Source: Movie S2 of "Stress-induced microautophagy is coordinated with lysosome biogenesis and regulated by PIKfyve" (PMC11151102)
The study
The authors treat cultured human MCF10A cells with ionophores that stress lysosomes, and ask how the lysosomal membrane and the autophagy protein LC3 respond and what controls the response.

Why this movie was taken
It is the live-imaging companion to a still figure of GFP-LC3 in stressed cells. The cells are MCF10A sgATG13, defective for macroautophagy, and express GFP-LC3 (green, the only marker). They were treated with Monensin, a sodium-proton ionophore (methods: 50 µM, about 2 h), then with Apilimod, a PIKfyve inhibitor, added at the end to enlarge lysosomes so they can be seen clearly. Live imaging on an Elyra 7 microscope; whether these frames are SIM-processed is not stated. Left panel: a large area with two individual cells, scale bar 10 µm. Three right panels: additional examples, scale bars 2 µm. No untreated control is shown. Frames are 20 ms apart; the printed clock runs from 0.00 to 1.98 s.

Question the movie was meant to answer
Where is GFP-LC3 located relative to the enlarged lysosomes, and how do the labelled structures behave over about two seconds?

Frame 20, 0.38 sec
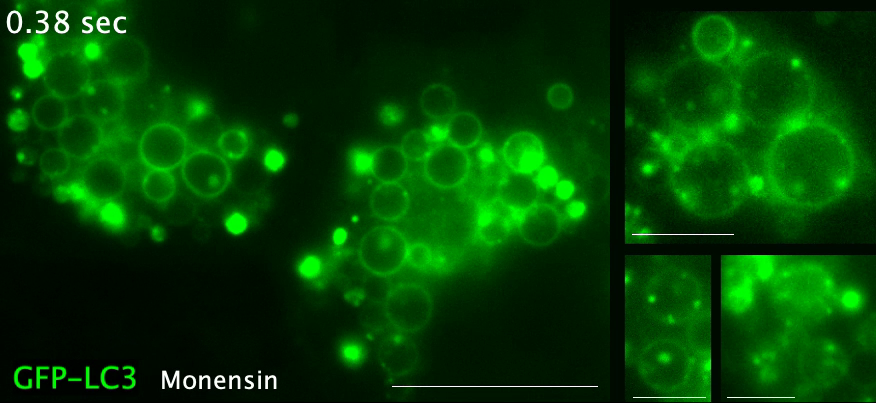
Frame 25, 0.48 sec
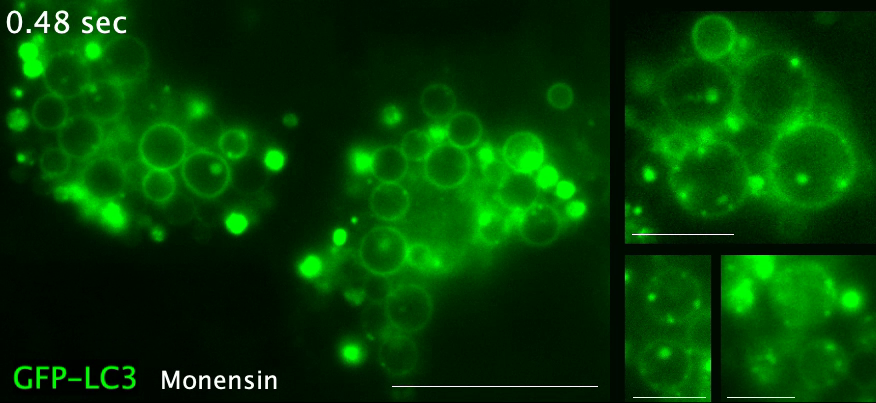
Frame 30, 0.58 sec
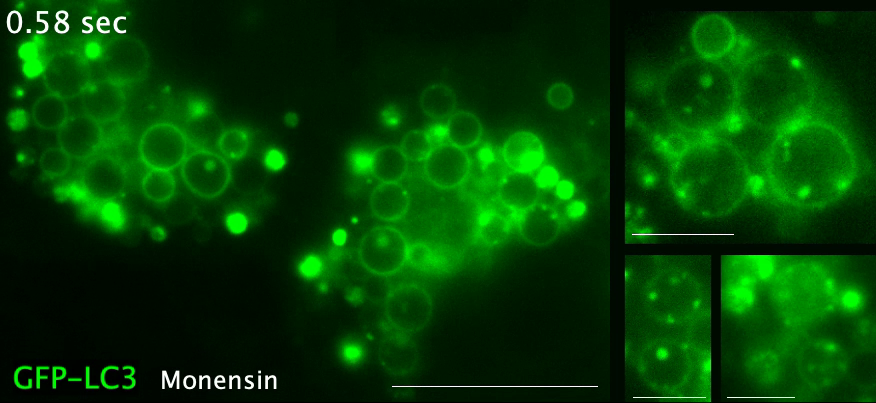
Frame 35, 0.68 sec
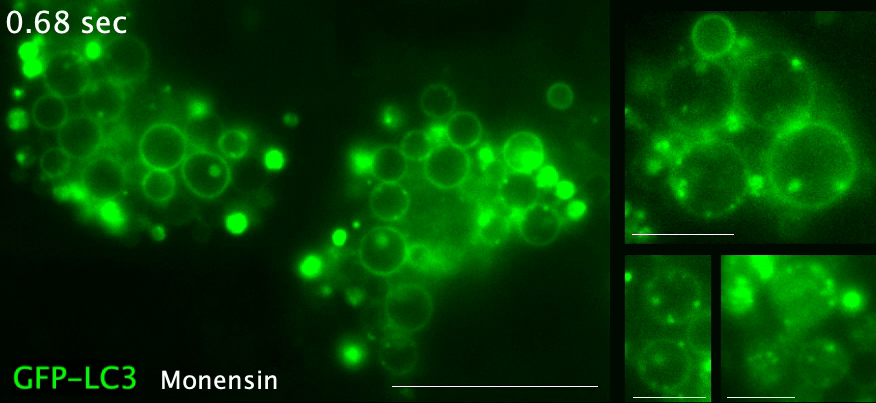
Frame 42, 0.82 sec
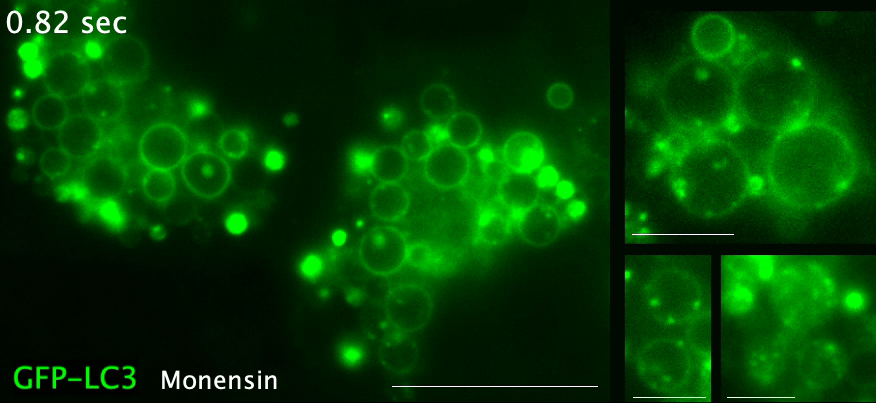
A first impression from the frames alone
The rim-sliding LC3 spot does not stop after 0.64 s; it keeps creeping the same way around the curve to the vacuole-vacuole interface. The notes describe a spot moving about 0.5 µm at nearly 2 µm/s and then slowing. Across the sheets, what looks like the same spot stays traceable to 1.98 s. It follows the upper contour of the vacuole and advances by eye roughly another 0.4 µm over about 1.3 s without clear reversal, ending near the apex opposite the upper vacuole's bottom spot. Fast-then-slow travel that follows membrane curvature is hard to explain by free diffusion. It could be a motor-driven vesicle that becomes held to the membrane, an LC3 patch drawn along the membrane, or a particle drawn into the narrowing cleft between two vacuoles. If the LC3 membrane itself mediates capture, this would show live docking of an LC3-positive carrier onto a stressed vacuole. That last reading is inference.

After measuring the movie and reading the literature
One LC3 spot travels one way around vacuole
In one swollen lysosome, a small LC3-marked spot at the rim sat still, moved half a micrometre in a quarter of a second, then drifted about as far again the same way over 1.3 seconds; what drives it was not tested, and no other compact spot followed did this.

What this case most needs cannot be done with the movie: there is no microtubule marker, no drug that stops transport, no second membrane colour and no depth. So the motion can be described, but its cause cannot be tested. It is also one spot on one vacuole.

In these cells, monensin stress coats lysosomes with LC3. The authors used the movie to show the coated rings and the vesicles that tumble inside. Here the object is a small LC3 spot at the rim of one swollen lysosome.

The movement is real. A rim kymograph gives one unbroken trace over about 80 degrees, and frame views show the same compact spot. It is still until about 0.38 s, moves 527 nm in 0.26 s at 2.07 µm/s with 13 of 13 steps forward, then goes a further 457 nm the same way in 1.34 s. Smoothed over five frames it never steps back more than 2 nm. Panel drift is too small to explain this. But the late part is not a steady creep: it comes in bursts, stops after 1.7 s, and several stretches taken alone look diffusive.

A motor-pulled vesicle on the lysosome surface fits best, at about 45%. The fast run matches dynein-driven phagosomes, and the creep goes further than its own step noise should allow (P about 0.0005). That figure is generous, because the spot was picked for looking directed. Of nine rim features tracked, it is the only compact one-way runner. Two others clearly wander and reverse, but a broad band in another panel also slid one way by 380 nm, and a band on this vacuole slid early on. These slides overlap with the run, while the neighbour's rim sharpened and the spot brightened. Focus settling is therefore not excluded, though it explains the later travel poorly.

Whether the spot is a vesicle or a patch of membrane is open: it lies within tens of nanometres of the rim. It ends facing a visible gap, which speaks against cleft capture. Docking through LC3 is not shown.

Movie S1 shows nearly fixed rim patches, but for only 0.26 s. The source passages, Figure 2 and supplement say nothing about rim movement. The nearest paper opened shows vesicles tethered to CASM lysosomes, without such motion in the passages read. What is left as new is one well-measured example of a common kind of motion in a less usual place. Nocodazole with a second membrane colour would be the next test.

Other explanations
1. LC3 patch in the lysosome membrane, or tubule base, moved by a motor or membrane flow: about 22%. For: on the rim within error; broad bands also slid (lower left of the same vacuole, 213° to 188° by about frame 35, then partly back; top-right panel, 380 nm). Against: 30-57 nm outside the rim during the run, though fit bias could give that.
2. Tethered vesicle sliding passively: about 15%. For: diffusive stretches above; small vesicles mostly diffuse at 0.1-0.3 µm²/s (PMC10587482, abstract only), which covers the run's D estimate. Against: 13 of 13 forward steps; net creep too long for its D.
3. Focus settling, or an oblique filament crossing the focal plane: about 9%. For: the run and both band slides fall in the first 30-45 frames; the neighbour's rim sharpens; fitted rim radius rises 22.8 to 24.6 px from frame 1 to 33; spot amplitude rises 43 to 82 during the run and falls to 50-60 at the end. Against: spot width stays steady, upper-vacuole spots hold place, creep continues after settling; panel sharpness changes little.
4. Capture in a narrowing cleft: about 4%. Against: the run is beside the right-hand neighbour but the spot goes on to face a visible gap.
5. Vacuole drift or rotation: about 2%. The left band moved in the opposite rotational sense, then stayed near 190-197° while the spot went on.
6. Different objects joined: about 3%; unbroken trace, but the bright intraluminal vesicle passes close before frame 20.
LC3-mediated docking: untested. No arrival from cytoplasm or fusion is seen; the spot is at the rim from the start.

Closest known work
Nearest opened: PMC12583604 (passages): BLTP3A tethers clusters of small VAMP7 vesicles to endolysosomes and is re-recruited through ATG8/CASM; clusters are dynamic. Same: vesicles held on CASM lysosomes. Differs: damage rather than monensin; no subsecond one-way movement along a rim in the passages read. Left as new: one tracked example of one-way rim travel by an LC3 spot.
PMC11151102 (source, opened): same movie; rings and ILVs only.
PMC8186482 (passages): small vesicles tethered around multivesicular bodies by EM; no motion.
PMC4752818 (passages): dynein clusters move phagosomes at about 2 µm/s; whole organelle moves.
PMC3908945 (passages): speeds of whole normal and swollen lysosomes.
PMC2796722 (passages): vesicles leaving Dictyostelium phagosomes, consistent with microtubule transport, not individually tracked.
PMC12937800, PMC10587482 (not opened; search openings only): pause-and-run cargo; small vesicles mainly diffuse.
Nine searches found no report of an LC3 spot travelling one way along an enlarged lysosome rim; they cover PubMed Central titles and abstracts only.

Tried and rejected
Tests that could not be run: microtubule label, nocodazole, second colour, z-stack, untreated movie, raw unprocessed data. Frames are scaled 8-bit, compressed; intensities are not amounts.
The first ring survey was offset and missed the vacuoles; the corrected one still missed several small circles, so the 8 comparison features are not a census.
Results against a clean contrast: top-right broad band 380 nm net, backslide 12 nm, exponent 1.55; upper 155° 477 nm net, backslide 57 nm, exponent 1.41 (may jump between neighbours); lower-left band exponent 1.46, backslide 129 nm; main-panel 30° feature 492 nm net, backslide 120 nm, exponent 1.13. Only the two top-panel spots (exponent 0.84) and the static upper 268° are clean controls; main-panel 140° gave 2 nm net with backslide 384 nm, a noisy track.
Early fits (frames 5-20) are noisy because the bright intraluminal vesicle passes close. Some rim-radius fits locked on a neighbour at 30.75 px; medians used. One rim-centre fit failed near frame 81 and was excluded. The negative-D result for the upper bottom spot was dropped. One script failed on indexing. Third-panel drift (2-3 px) does not touch this vacuole.

